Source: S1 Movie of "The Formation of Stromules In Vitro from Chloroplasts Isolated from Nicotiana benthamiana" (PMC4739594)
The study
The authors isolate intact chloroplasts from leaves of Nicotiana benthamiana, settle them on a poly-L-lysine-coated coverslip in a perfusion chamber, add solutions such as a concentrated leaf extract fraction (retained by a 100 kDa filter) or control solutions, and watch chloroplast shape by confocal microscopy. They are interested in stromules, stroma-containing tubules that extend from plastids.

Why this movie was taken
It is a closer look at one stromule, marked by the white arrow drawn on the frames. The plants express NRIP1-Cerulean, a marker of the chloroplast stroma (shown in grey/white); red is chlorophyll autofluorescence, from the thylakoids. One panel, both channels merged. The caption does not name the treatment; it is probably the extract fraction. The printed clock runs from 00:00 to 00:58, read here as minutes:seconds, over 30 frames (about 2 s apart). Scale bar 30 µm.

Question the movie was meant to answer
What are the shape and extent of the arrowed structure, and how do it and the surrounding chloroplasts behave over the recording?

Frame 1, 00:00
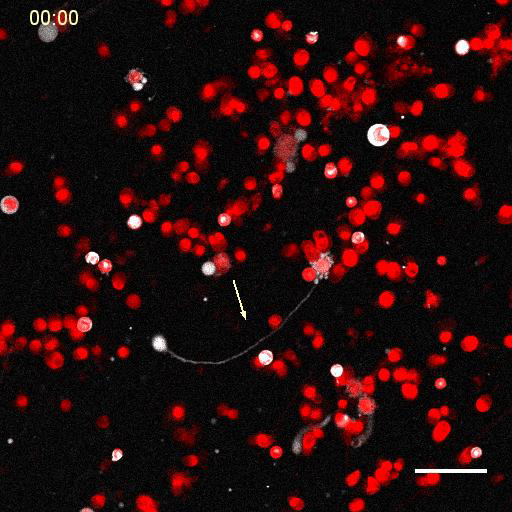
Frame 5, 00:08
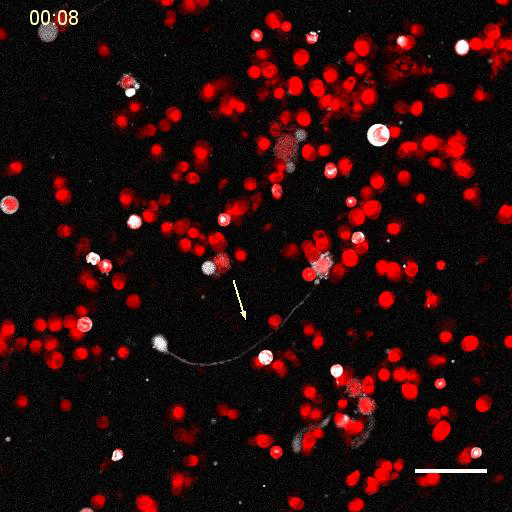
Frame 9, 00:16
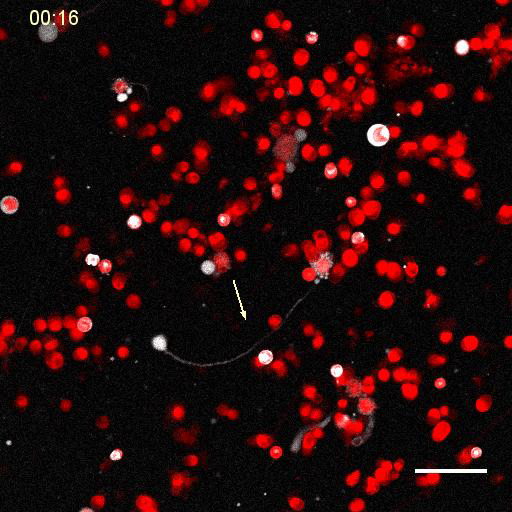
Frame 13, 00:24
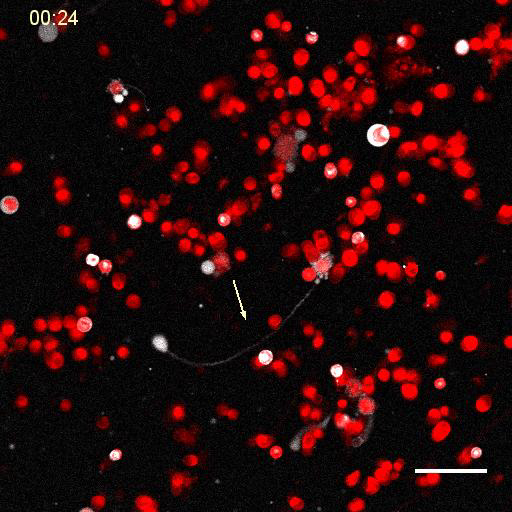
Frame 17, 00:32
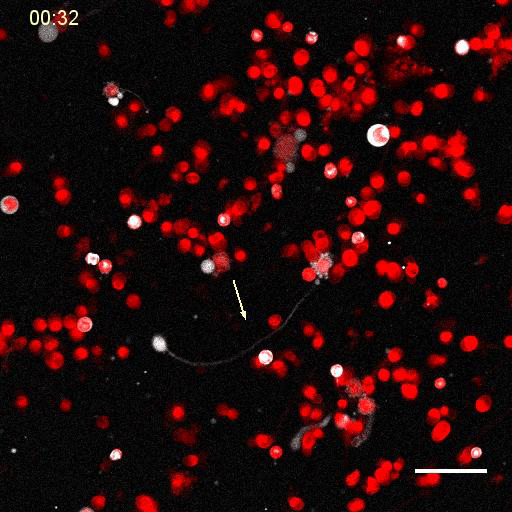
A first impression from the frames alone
A very long stromule keeps a slack-looking curve instead of straightening, retracting or pearling. The tubule stays a smooth bow, visibly longer than the straight line between its ends, for 58 s, with only small reversible kinks. A freely suspended membrane tube held at its ends under appreciable tension should straighten, and one with a free end should recoil. Inference: either membrane tension is very low, or the tubule is held at points along its length by the coating, by retained filaments or by an internal or surface scaffold that makes it stiff. The kinks recur only near the parent, so the rest may be more constrained. Maintenance without an intact cell is seen; the mechanism is not.

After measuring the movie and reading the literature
A bowed chloroplast tubule bends at a neighbour
One very long tube from an isolated chloroplast keeps its bowed shape for about a minute while trembling slightly; it runs straight on one side of a neighbouring chloroplast and curved on the other, so it is probably caught there, but what holds the rest of the curve is unknown.

What could not be tested comes first: there is no z-stack, no cut, no change of coating, and one tubule. The mechanism is therefore inferred.

The bow is real in 30 of 30 frames. From bulb to parent the contour is 74.1±0.3 µm against a chord of 66.8±0.4 µm, with sag near 13.3 µm at start and end. Surrounding chloroplasts do not shift as a field and no blocks are repeated. No pearling is visible, within about 0.9 µm resolution.

The shape is not uniform. The 21 µm between the parent and an in-plane red chloroplast is straight; the bend lies at that chloroplast, which sits on the inner side, where a tense thread would press. The excess length lies between there and the bulb.

The tubule trembles by 0.2-0.4 µm along its whole length, well above tracking noise, so it is not firmly glued. The statement that kinks recur only near the parent fails. In the bowed part, variance falls about as the inverse square of mode number, like a string; if thermal, tension is 0.2-0.4 pN. Movement and correlation dip at the chloroplast and about 10 µm from the bulb, more than in simulated free strings (0 of 14 image simulations, 0 of 500 without images). But hard pins predict much less movement than seen, the free-string model also overestimates correlation elsewhere, and bulb rotation could explain the dip near the bulb. I keep the chloroplast contact as probable and the second as possible.

At that tension a free bow would relax in 2-4 s, so I infer that it is held. Steady flow is the main rival: particles drift toward the bulging side, but more than tenfold too slowly. Flow may have made the bow. S2 goes against general persistence: one bow swells and another tubule lengthens over three frames. In S1 itself a drifting chloroplast's stromule changes shape within a minute; S3 stromules bead and retract. Patchy adhesion to poly-L-lysine cannot be excluded.

The paper uses S1 only for length (109 µm, longer than I trace), and already says S3 stromules seem under little or no tension and appear to contact other chloroplasts. Anchoring at kinks is known in cells on actin (PMC5815851) and by ER contacts (PMC10726010). What remains is a modest case: one isolated stromule, probably caught on a neighbour.

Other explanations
1. Steady flow or drag bows a tube held at two ends (18%). For: S1 particles drift about 0.5-0.7 px/frame (0.1-0.15 µm/s) toward the bulging side; a chloroplast trailing a stromule drifts about 0.35 µm/s; in S2 a bow with its bulb fixed to 0.1 px swells 2-6 px while a bulb on another tubule drifts about 18-22 px/frame in the same down-left sense. Against: about 4.7 µm/s needed at the fitted tension, more than tenfold too fast; this depends on thermal motion and bulk drag. As the ORIGIN of the bow, flow is compatible with the best explanation.
2. Weak or patchy adhesion to the glass along the tubule (17%). For: poly-L-lysine coating, static mean shape, local correlation low almost everywhere. Against: movement 0.2-0.4 µm everywhere, well above noise, which rejects only continuous firm adhesion. No z information.
3. Truly slack tube, near-zero tension (7%). For: authors' remark on S3; S2 tubules lengthen. Against: one straight segment, small movement, 1/n² spectrum.
4. Stiff internal or surface scaffold (3%). Against: a beam gives about 1/n⁴. A curved soft scaffold is not excluded.
5. Other or unresolved, including out-of-plane obstacles or a gel-like extract (5%). Artefact: excluded for the bow; for the dips, recompressed free strings do not reproduce them (14 runs), though an 8-px block grid exists.

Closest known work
Nearest opened: PMC5815851 (passages): in living N. benthamiana, actin filaments are anchor points at stromule tips or kinks, and retracting stromules pause there. Same: local anchoring and kinks. Left as new: a candidate contact with another isolated chloroplast, outside the cell, in one tubule.
PMC4739594 (source, opened): same preparation; low tension and contact with other chloroplasts already stated for S3. Left: shape and fluctuation measurements of S1.
PMC10726010 (passages opened): ER contacts pull and hold local parts of stromules. No ER label here, and the source paper notes ER fragments can stay on isolated plastids, so this cannot be excluded.
PMC7666715 (opened; essentially abstract returned): stromules as lipid nanotubes; no held bow in the part read.
PMC3211838 and PMC6334941 (not opened; search listings only): lipid nanotube mechanics and fluctuations.

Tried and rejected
First static control was contaminated by real structures, redone with an empty patch. A ±9 px window jumped to a bright neighbour at arc 88-105, redone at ±5 px. "Kinks only near the parent": rejected. Stiff rod: disfavoured by mode scaling. Flow alone: too slow more than tenfold under the thermal assumption. Compression blocks as cause of dips: not reproduced, but only 14 runs per condition with a single-frame JPEG model. Hard pins: do not fit either. Particle drift may be biased low by short links (12 px limit); a ±25 px correlation gave the same small drift.

